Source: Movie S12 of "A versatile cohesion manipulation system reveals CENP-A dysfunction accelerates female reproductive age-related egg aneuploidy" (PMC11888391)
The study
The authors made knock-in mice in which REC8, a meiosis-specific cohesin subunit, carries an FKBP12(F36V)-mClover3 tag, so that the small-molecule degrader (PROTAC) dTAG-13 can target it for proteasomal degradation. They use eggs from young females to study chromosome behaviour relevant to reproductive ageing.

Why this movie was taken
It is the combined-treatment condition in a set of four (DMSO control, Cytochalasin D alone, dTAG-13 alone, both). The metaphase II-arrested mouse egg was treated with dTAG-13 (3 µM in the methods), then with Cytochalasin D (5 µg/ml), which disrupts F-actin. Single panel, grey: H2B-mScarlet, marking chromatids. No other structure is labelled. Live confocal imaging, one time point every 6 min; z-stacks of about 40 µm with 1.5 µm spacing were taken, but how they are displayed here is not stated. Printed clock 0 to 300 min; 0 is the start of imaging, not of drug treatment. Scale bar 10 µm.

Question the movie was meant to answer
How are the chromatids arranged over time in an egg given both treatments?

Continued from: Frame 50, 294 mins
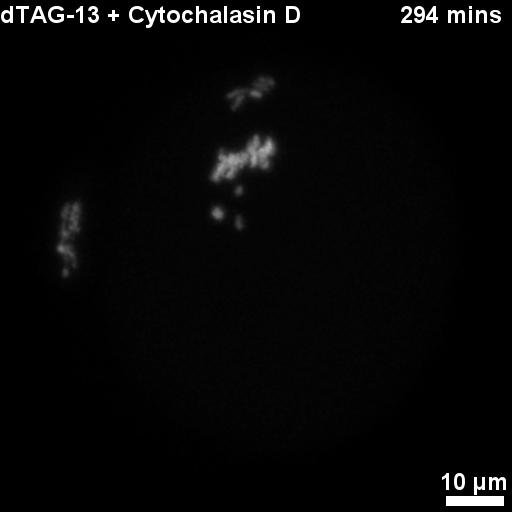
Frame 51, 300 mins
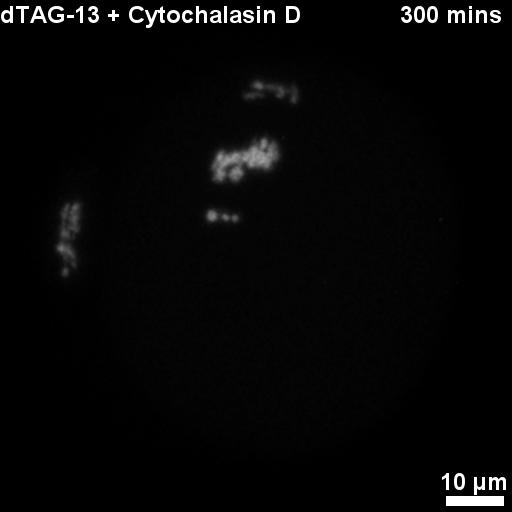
The egg ends the movie with its chromatids still divided between a central plate and loose groups on both sides, most likely within one mobile spindle. The plate and the line joining the outlying groups turn the same way by roughly 10° while polar body chromatin stays put. Plate rods now look like rounded spots. As polar body chromatin stays sharp, they are probably tipped end-on by spindle turning, though some may have lost alignment.

On the near side, three bodies form a row about 4 µm long, 10–11 µm from the plate's centre. Either the small inner body was pulled out nearly 5 µm, or it joined the rounded lobe now on the plate and another body split into two. Across the plate, slender rods make a row about 9 µm long, again suggesting a broad pole.

After five hours, chromatids have escaped and probably returned repeatedly, without anaphase or full scattering. Actin's contribution requires comparison with dTAG-13 alone.

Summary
In a metaphase II egg, REC8 cohesin holds sister chromatids together so that opposing microtubule pulls keep them aligned. When cohesion fails, each chromatid can be pulled independently. Here REC8 and actin were targeted before imaging, but neither their loss nor the spindle is visible.

At 0 min nearly all the egg's chromatin formed one rosette. Single rods were outside it by 6 min, and from about 24 min the plate was seen more from the side. Loss was piecemeal, with bursts around 96–120, 222–234 and 270–276 min. Loose chromatids gathered on opposite sides of the plate, probably toward the spindle poles, yet some moved back and probably rejoined it (66–84, 168–174, 288–294 min). One body, probably more than one chromatid, reached about 18 µm out by 264 min before returning. The chromatin signal outside the plate was about 5% at 6 min, 20% from 120 min and nearly 40% at 276–288 min, then 20–25% after the last return. The plate bowed, briefly gapped at 282 min and re-formed. At 300 min a central plate lay between two loose groups, without anaphase. Presumed polar body chromatin stayed arranged throughout.

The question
After both treatments, this egg's chromatids form a persistent but unstable central plate, with a changing minority scattered on both sides. The 0 min frame shows near-complete gathering; 96 min shows about five loose bodies; 156 min shows loose chromatids gathered on both sides; 264 min shows the longest excursion and 276–288 min the most loose chromatin; 300 min shows plate and loose groups coexisting. Scattering was partial, dynamic and partly reversible.

The companion movies, one egg each, give context. The DMSO egg loses no chromatid in 300 min. The Cytochalasin D egg loses one that returns by about 49 min and another that stays out from 182 min. The dTAG-13 egg keeps a neat plate, loses its first body at about 24–30 min and a second by 138 min, and holds both far out; only near the end does its loose signal reach about 25%. The combined egg therefore scatters earlier, in more bodies and in a more shifting pattern, but excursions of 16–18 µm also occur with dTAG-13 alone. This fits earlier work in which actin disruption sped scattering in eggs with reduced REC8 (PMC9858517). Single eggs cannot establish actin's contribution, and here chromatids cannot be counted or traced reliably, overlap hides some, and sisters cannot be identified.

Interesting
1. Freed chromatids apparently re-enter the plate (66–84, 168–174, 288–294 min). In earlier work, about 62% of scattered chromatids realigned in control eggs with partly degraded REC8 but only about 31% after Cytochalasin D (PMC9858517), so return can persist without intact actin. Single chromatids may gain merotelic attachments, hiding cohesion loss in fixed eggs. Moderately sure; overlap is possible. Test with labelled kinetochores and microtubules, 3D tracking and Aurora B/C inhibition.

2. Plate and loose groups drift and turn together while presumed polar body chromatin stays put (180–198, 270–276, 294–300 min), so one spindle probably holds them. Poor anchoring could contribute: the plate wanders up to about 10 µm here, against about 7 µm in the DMSO and dTAG-13 eggs. But it wanders only about 4 µm in the Cytochalasin D egg, filmed for less time, and turning is similar in all four. Fairly sure of the shared movement; an actin cause is not supported by these movies. Test with tubulin and cortex labels in many eggs.

3. Presumed polar body chromatin keeps its arrangement for five hours while the egg's chromatids scatter. It is just as still in the DMSO, Cytochalasin D and dTAG-13 companion eggs, so its stillness does not depend on the treatment. Scattering may need active spindle forces as well as cohesin loss, though whether the polar body lost REC8 is unknown. The stability is clear; the explanation is a guess. Test by measuring REC8-mClover3 and microtubules in both compartments, and by depolymerising egg microtubules with nocodazole after REC8 degradation.

